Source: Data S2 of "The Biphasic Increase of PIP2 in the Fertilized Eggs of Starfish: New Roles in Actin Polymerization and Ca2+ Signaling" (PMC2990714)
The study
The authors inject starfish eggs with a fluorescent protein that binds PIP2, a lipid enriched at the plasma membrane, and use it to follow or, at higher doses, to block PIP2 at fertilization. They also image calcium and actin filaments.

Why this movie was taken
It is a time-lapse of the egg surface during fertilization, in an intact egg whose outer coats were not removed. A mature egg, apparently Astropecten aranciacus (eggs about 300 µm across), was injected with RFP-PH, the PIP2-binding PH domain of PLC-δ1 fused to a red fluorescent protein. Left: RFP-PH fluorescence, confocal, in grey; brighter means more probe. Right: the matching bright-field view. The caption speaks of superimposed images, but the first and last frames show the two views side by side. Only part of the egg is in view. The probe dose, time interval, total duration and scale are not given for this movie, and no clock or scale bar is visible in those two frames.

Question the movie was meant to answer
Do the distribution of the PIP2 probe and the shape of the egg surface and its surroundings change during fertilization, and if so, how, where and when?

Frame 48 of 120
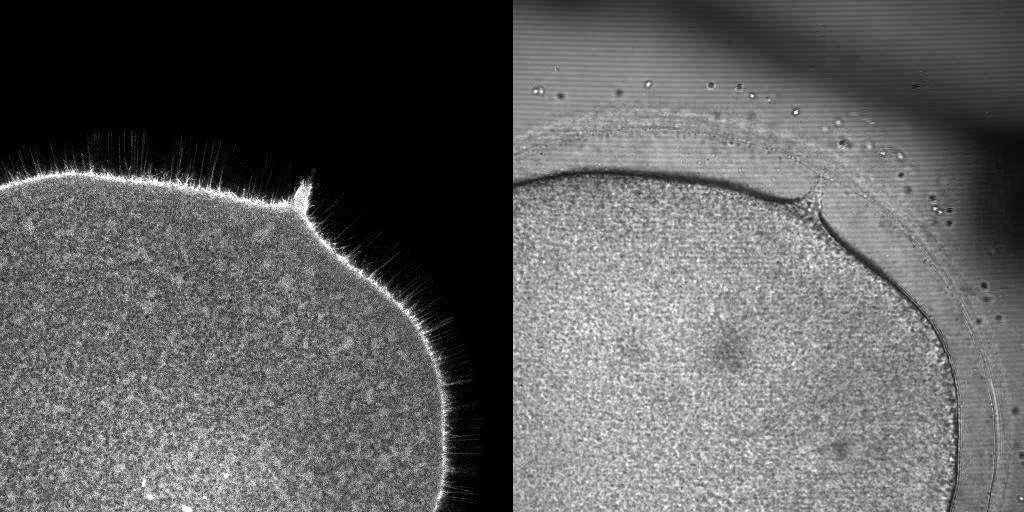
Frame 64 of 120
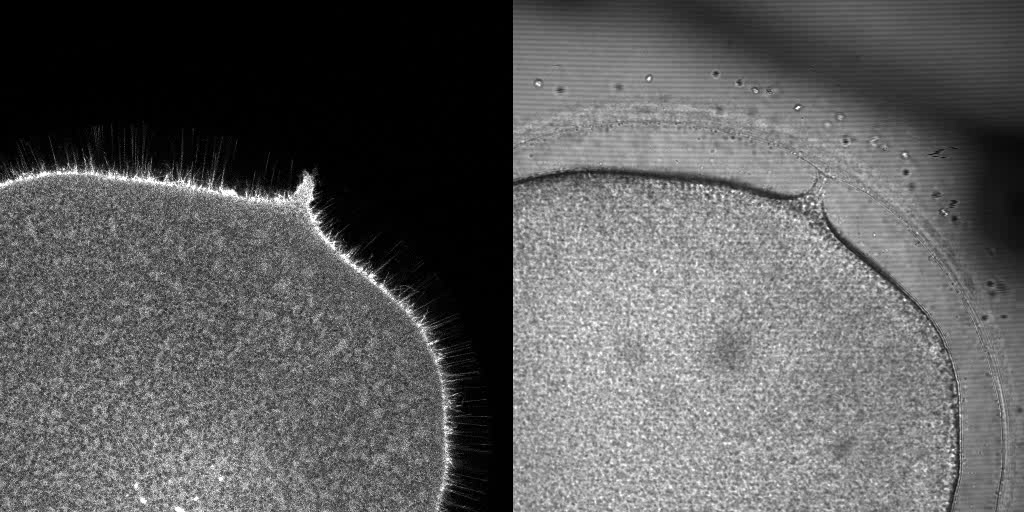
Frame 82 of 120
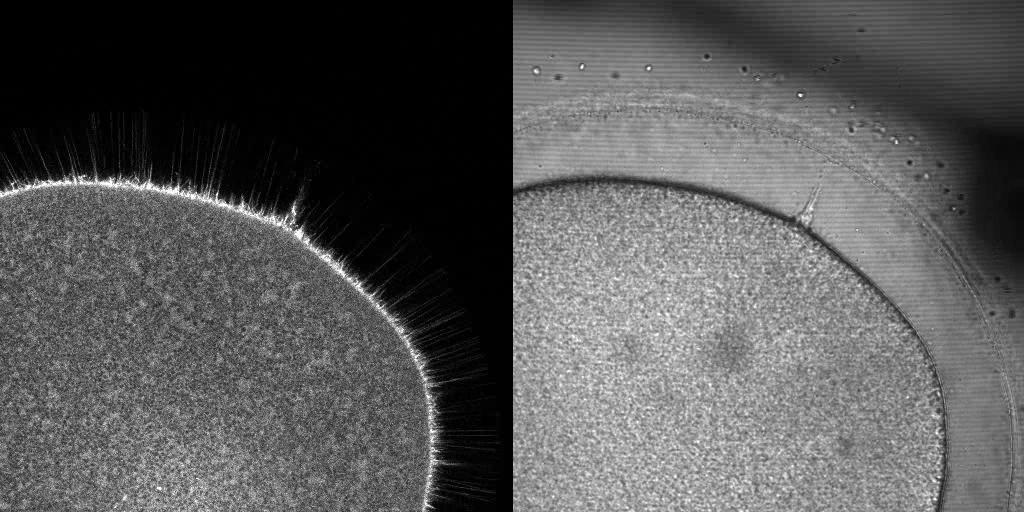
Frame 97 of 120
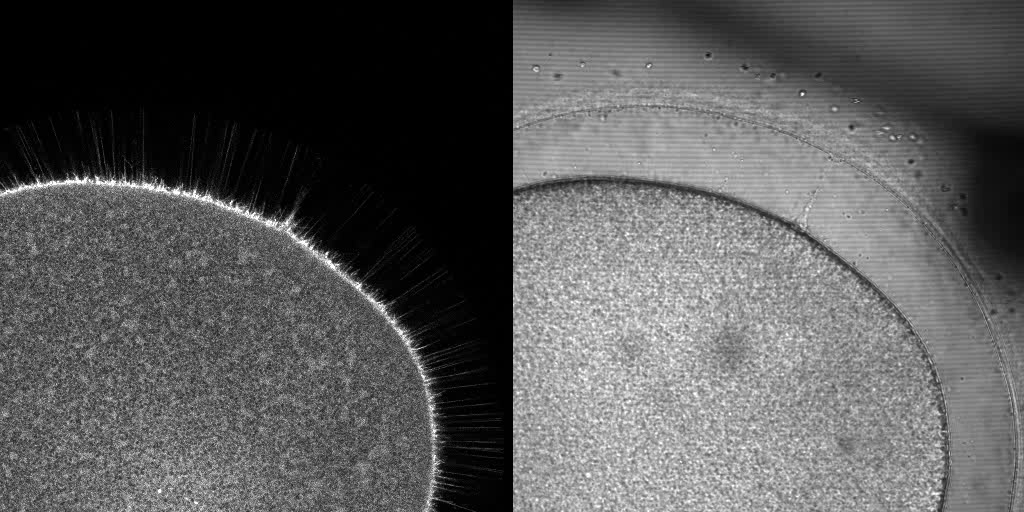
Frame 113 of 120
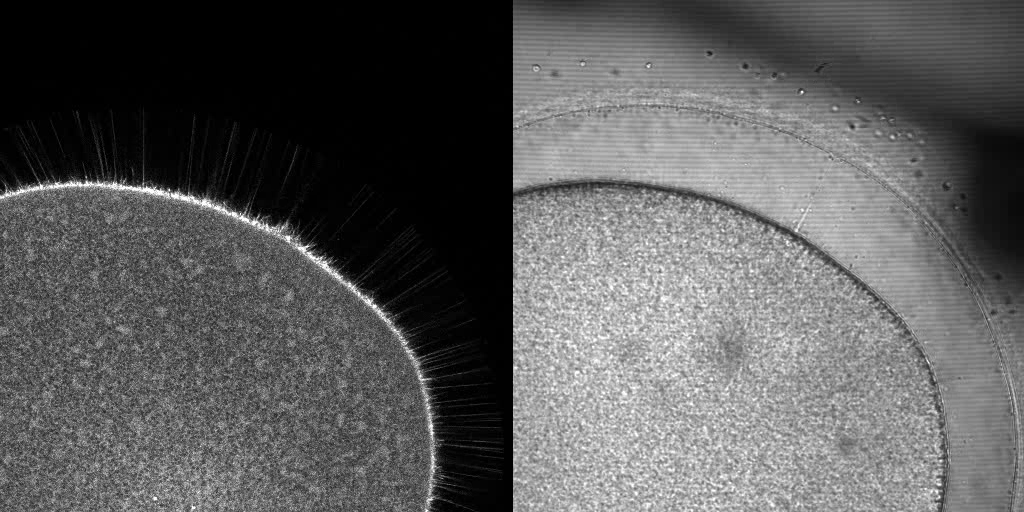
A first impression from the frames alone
The cone carries load between egg and envelope and recoils when the join is lost. Seen: up to frame 73 the cone is tall, its strands meet the envelope at an inward dip, and its flanks are concave. In the next distinct image (frame 77) the dip is nearly gone, the cone is short and frayed, and the flanks are convex. Inference: the concave outline of that whole sector was at least partly held in place by one attachment under tension, so the cone's height and the dent around it are not set by actin growth alone. Known: in this starfish the membrane at the sperm site can stay attached to the vitelline layer after it has separated elsewhere (PMC2570615). Caveat: the interval between these two images is unknown and may be longer than the others, so a slow release could look like a snap.

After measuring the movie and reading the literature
Stretched sperm-entry cone lets go of egg coat
In one fertilized starfish egg, the cone of cytoplasm at the sperm-entry site stays joined to the rising egg coat for minutes, dimpling it, and then collapses within one time-lapse step of about 46 seconds as the coat moves outward and the egg surface drops inward, as a stretched link giving way would look, although no force was measured.

What is missing comes first: no force was measured, nothing was cut, and the release falls between two images. That the cone carried load is therefore inference, from one event in one egg.

When a starfish egg is fertilized, its outer coat lifts away and a cone of cytoplasm rises at the sperm-entry site. Here the cone's strands reach the coat and hold it in a dip that deepens from 7.8 to 11.5 px over images 16-20, beyond anything the same measure finds elsewhere along the coat.

Between frames 73 and 77, consecutive distinct images, this fails. The cone falls 22 px, then 16 more. The dip at least halves at once and is gone by image 24. The concave right flank becomes flat, then weakly convex. The first reader saw a real event. The worry about a long gap is answered by Fig. 3A, which appears to print the same egg with times that fit about 46 s per image.

The telling measurement lies far from the cone. In this step the coat moves outward by a median of 5.5 px in all eight sectors and the egg's edge moves inward by 6 px. Both are the largest of 21 steps; the coat's later steps are 0.5 px or less. Jelly sharpness and texture matching do not change, so refocus or a splice is unlikely. Opposite moves are what a released link would give. A burst of swelling that tore the join would look the same, and a tilt of the egg alone is not excluded.

Several results narrow the reading. The dent did not spring outward: everything moved inward. That side had flattened before the cone was tall and stays flat. The distant right shoulder was already falling. A thin strand, and perhaps a small dip until image 23, remain, so the join may not be fully lost. In printed stills, a bent coat later freed appears in both eggs shown as a series with a cone, this one and an R40A egg, but not in two eggs shown at one time each, Data S1 and Fig. 4.

The source paper prints before and after images without comment in the passages read. The same group's PMC2570615 already describes the cone's membrane staying attached, detaching and retracting in this species, and suggests an 'elastic force'. The core idea is known. What is left as new is the measured, simultaneous step of coat and egg in one egg, held in a tight chamber. Cutting the strands during fast imaging would decide it.

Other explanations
Shares of the remaining 40%.

1. A burst of perivitelline swelling pulls the cone off, so the step is cause and not result (about 20%). For: the gap opens all along the arc seen. Against: no other step in images 11-30 exceeds 2.25 px in the envelope, and it nearly stops afterwards. The order cannot be resolved.

2. Cone actin disassembles and the cone shrinks by itself (about 8%). For: a frayed stub persists and fades over images 21-30. Against: this alone does not predict a 5-6 px outward move of the envelope far from the cone. It could still trigger release.

3. The egg tilted, or egg and envelope slipped in the chamber (about 10%). For: single plane, eggs held in a tight space; the egg moves unevenly, more on the right. Against: envelope motion fits outward expansion (rms 0.62 px) better than translation (1.65 px), jelly sharpness is unchanged and the fixed edge is stable. Tilt of the egg alone is not excluded.

4. Missing images make a slow change look sudden (about 2%). Against: Fig. 3A times fit one interval of about 46 s; even the full 11-13 min bracket gives only about 3 px of envelope motion at the 1 px per step rate.

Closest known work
NEAREST: PMC2570615 (opened, text only), same group and species. It reports the membrane in the cone 'not yet detached' from the elevating vitelline layer, then detaching and retracting behind the sperm between about 4:42 and 7:01. Its Data S1 legend says sperm incorporation is seemingly driven by the 'elastic force' of the detaching cortical cone, and its Discussion suggests perivitelline swelling helps bring the sperm in. Same: attachment, detachment, retraction, the elastic idea. LEFT AS NEW: the measurement, in one egg, that egg and envelope make their largest opposite steps, far from the cone, in the image where the cone collapses. Its movies and figures could not be viewed here, so the same step may be visible there.

PMC2990714 (opened): the source; prints the event without comment in the passages read.

PMC7158055 (opened at matched passages): actin-based cones; no load or recoil there.

PMC10000582 (opened): a tether-like acrosomal process between sperm head and cone in immature oocytes, a different link.

PMC10669828 (opened): cones and vitelline separation; no recoil in the passages shown.

PMC3377674 (opened): vitelline elevation, not this event.

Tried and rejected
Frame repeats, stage drift and refocus of the jelly as the cause. A long missing interval, from Fig. 3A times. Rigid translation of the envelope. Splitting the egg's step into translation and shrinkage was unstable over this arc, so only raw radial steps are used. Phase correlation of egg interior texture was too noisy. Envelope tracing was unreliable in images 13-15 and is not used there. The dip in images 21-22 cannot be told from a granule's false dip.

